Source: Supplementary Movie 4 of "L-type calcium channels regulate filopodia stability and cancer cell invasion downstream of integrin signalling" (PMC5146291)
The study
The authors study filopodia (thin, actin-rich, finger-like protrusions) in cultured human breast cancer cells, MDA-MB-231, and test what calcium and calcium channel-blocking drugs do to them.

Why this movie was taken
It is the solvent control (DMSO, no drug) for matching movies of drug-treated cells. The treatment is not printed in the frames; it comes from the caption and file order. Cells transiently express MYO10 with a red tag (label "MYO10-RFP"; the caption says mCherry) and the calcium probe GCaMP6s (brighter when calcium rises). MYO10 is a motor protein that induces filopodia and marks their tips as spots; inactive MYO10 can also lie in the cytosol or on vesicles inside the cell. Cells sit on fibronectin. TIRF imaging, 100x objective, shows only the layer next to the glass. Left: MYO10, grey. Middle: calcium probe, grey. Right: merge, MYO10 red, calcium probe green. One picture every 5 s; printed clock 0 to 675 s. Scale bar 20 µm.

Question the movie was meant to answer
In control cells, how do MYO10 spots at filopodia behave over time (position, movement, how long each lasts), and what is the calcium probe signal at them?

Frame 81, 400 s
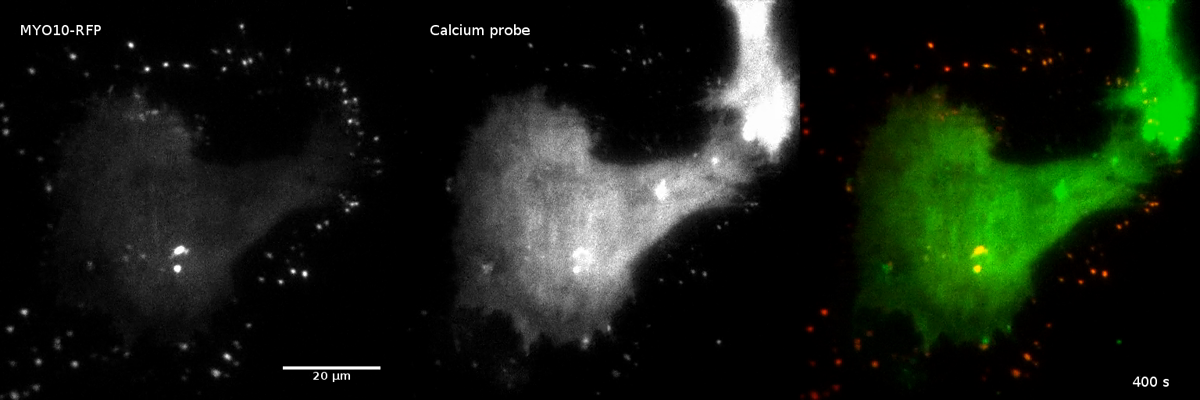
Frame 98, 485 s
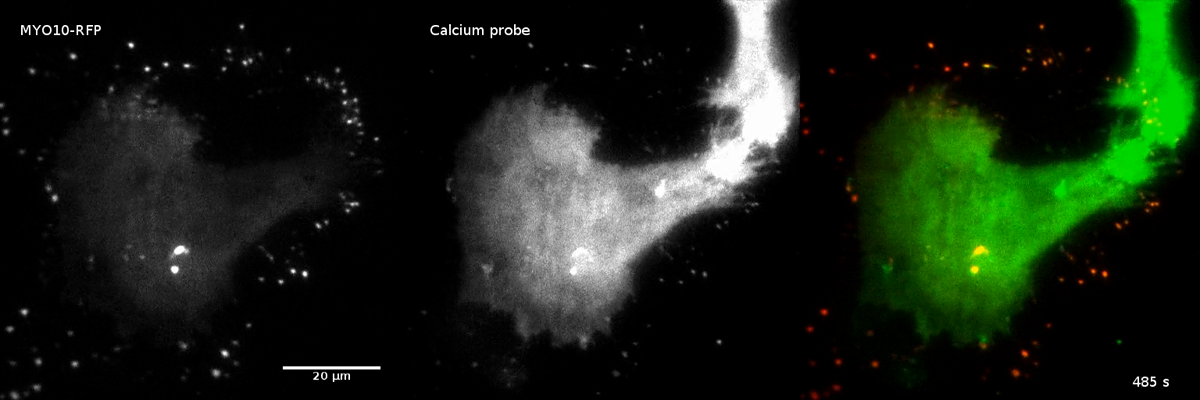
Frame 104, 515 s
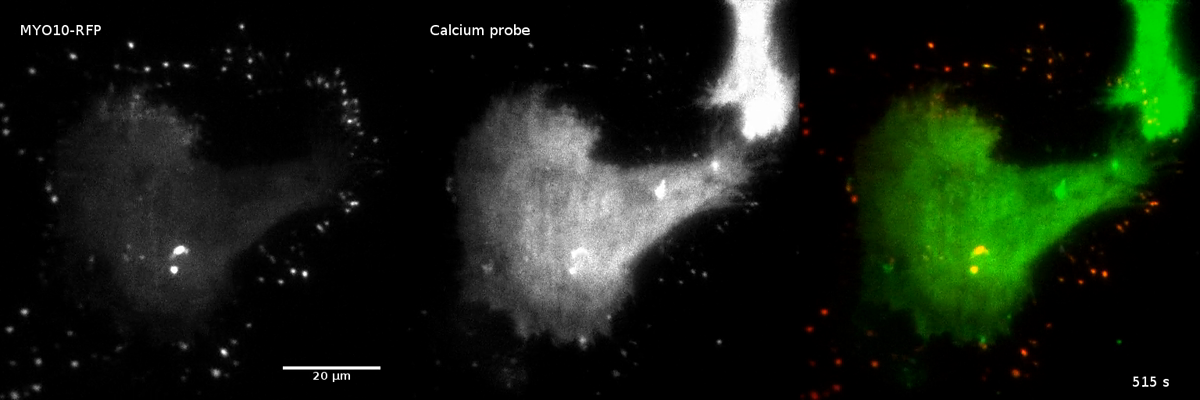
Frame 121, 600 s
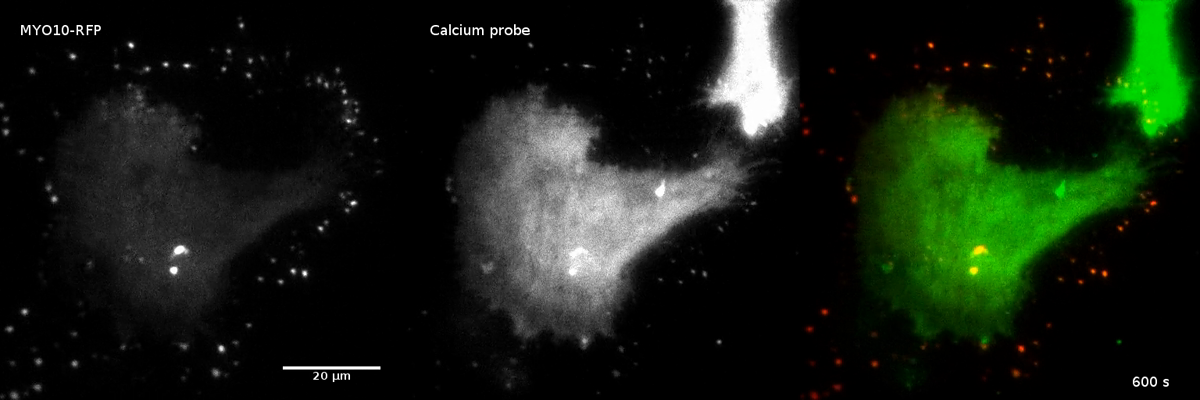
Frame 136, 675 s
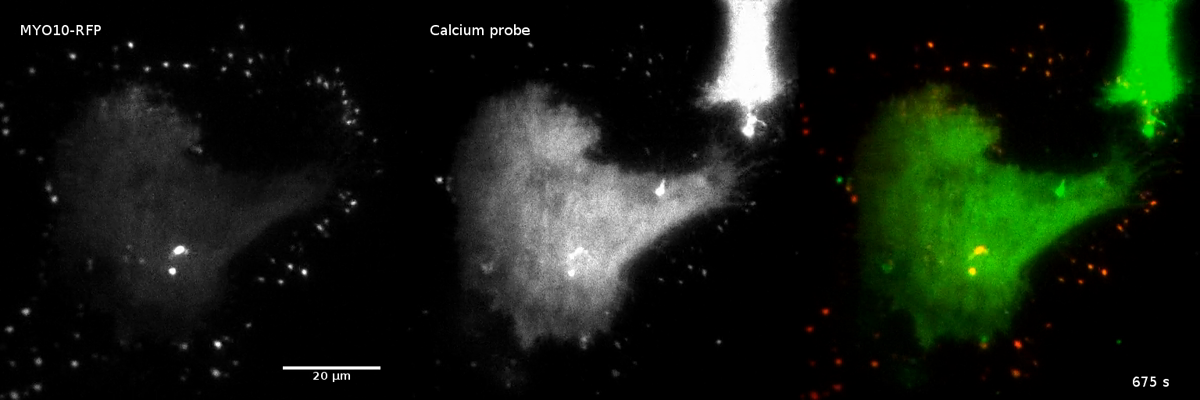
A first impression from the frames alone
The neighbour's stalk becomes brighter and more saturated after the arm's surge while its lobe collapses. Frames: the stalk is textured and below saturation for most of the movie, but looks broader and almost uniformly saturated from about 515-540 s to the end, while the main cell's baseline does not rise to match. The neighbour's faster retraction starts at about the same time. The notes follow its lobe and treat its probe as too bright to read, and do not mention this change in the stalk. Inference: a sustained calcium rise in the neighbour could drive contraction and detachment. Cytoplasm pushed back from the shrinking lobe, or a stalk spreading closer to the glass, would also brighten the probe. MYO10 there is too faint to correct for thickness.

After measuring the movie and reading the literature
Neighbour's stalk widens and brightens all along
In one neighbouring cell, the stalk that looks brighter late in the movie had been brightening and widening from the first frame until the display clipped to white, so the movie gives no good evidence that a lasting calcium rise switched on after the other cell's surge.

What could not be tested comes first. The neighbouring cell has almost no MYO10 signal (0.1-1.1 grey levels in the stalk) and no volume marker, and its stalk is clipped after about 550 s. Calcium, thickness and closeness to the glass therefore cannot be fully separated, and everything here concerns one cell in one movie.

The first reader saw this cell's stalk turn broad and uniformly white after the main cell's arm surged at 485 s, and suggested a lasting calcium rise that pulls the cell away. The broad white stalk is real. Its late start is not: in 3 of 3 stalk boxes brightness climbs from the first frame, for example 137 at 0 s, 202 at 180 s, 224 at 360 s and 238 at 450 s, before meeting the ceiling. Width follows, 15 px at the start, 37 before the surge, 47 at the end. Across the surge the corrected level moves only 4-11 grey levels. The exception is the stalk base, 1 of 3 boxes, whose slope rises from 7 to 31 per 100 s after 485 s and whose edge spreads faster from about 465 s.

A cell-wide calcium rise should lift all parts. From 500-540 to 620-660 s, 3 of 6 neighbour regions rose, all on the advancing left, and 3 fell, all on the retreating right and lobe. That pattern fits a moving footprint, which I infer. A small local calcium rise remains possible: at 485-490 s 3 of 5 readable regions were slightly higher, though all three were already climbing, and 2 were not.

A partial positive control exists. At 565-570 s the lobe's right side (+26%, half clipped) and fin tip (+12%) brighten for two frames while the main cell does not. The upper left flanks did not follow (+2%, -8%), so the control holds for the distal part only.

The retraction link is partly fair. The lobe was shrinking by 390 s, and its withdrawal sped up at about 475-490 s in 2 of 3 lower-edge columns, and near 500 s in 1 of 3 right-edge rows. Cause is untested.

None of 4 other opened movies repeats the situation; movie 6 is a weak parallel, with early probe rise unmatched by MYO10. Fig. 4c shows this field but only before the event, and the text passages and supplement pages examined do not discuss the neighbour. Position-dependent TIRF brightness is already known (PMC9678867). The finding is best read as slow shape change that clipping makes look like a late switch.

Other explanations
1. Sustained calcium rise after 485 s driving contraction (about 8%). For: base box slope 7.3 to 31.2 after 485 s; retraction speeds up at 475-490 s in 2 of 3 columns. Against: rise from 0 s in 3 of 3 boxes; 3 of 6 regions fall afterwards; shrinking already by 390 s; lobe right shows no step at 485 s.
2. Slow calcium rise over the whole movie as the main cause (about 12%; as a minor part, not excluded). For: stalk, lobe and fin all brighten in the first 300 s. Against: right halo falls from about 34 to 20 and lobe right from about 245 to 217 by 495 s. Needs a volume marker.
3. Focus or illumination drift (about 5%). For: the main cell also brightens in the first 10 s. Against: main cell flat afterwards; stalk edge steepness constant; Definite Focus used.
4. Clipping alone: explains the late, uniform look but not the widening, which is real.
5. Bleed from the main arm as cause of the sustained rise: rejected; the arm dims from about 160 to 41 as the stalk brightens. Scatter during the 485-490 s surge itself is possible.

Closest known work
Nearest opened: PMC9678867 (passages). Same: TIRF brightness depends on axial position, so grey level is not a safe quantity as a cell changes contact. Differs: F-actin in melanoma cells, no calcium probe or retraction. Left as new: nothing in principle; this is one more instance.
PMC9652252 (opened, passages): brief spontaneous voltage events in MDA-MB-231, linked by inhibitors to calcium-activated potassium channels. Resembles the 565 s pulse; differs: voltage, no TIRF, no detachment.
PMC4761371 (opened, passages): contact inhibition review; calcium matches only through cadherins. Same: contacting cells part. Differs: no calcium trace.
PMC5146291 (source, opened): 3-4 fold transient calcium rises after BAY K8644; not this event.
PMC5482063 (not opened; abstract): local retraction with distal protrusions; imposed optogenetic signal, osteoblasts.

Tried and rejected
Clipping correction: usable to about 550 s, then diverges. MYO10 as volume marker in the neighbour: no usable signal. Merge panel as an unclipped copy: also clipped at about 215. Shared flicker of stalk and main cell: r = -0.09. Lobe area at 485 s: contaminated by the arm entering the box, so edge positions were used. Camera seam at y about 38: absent from the right halo. Movie 6 as a model for redistribution: weak, because near the tail the probe rises 94 to 159 early while MYO10 does not (42 to 44), and the probe/MYO10 ratio also rises in the body centre (3.5 to 5.1); only the last stretch shows both rising.

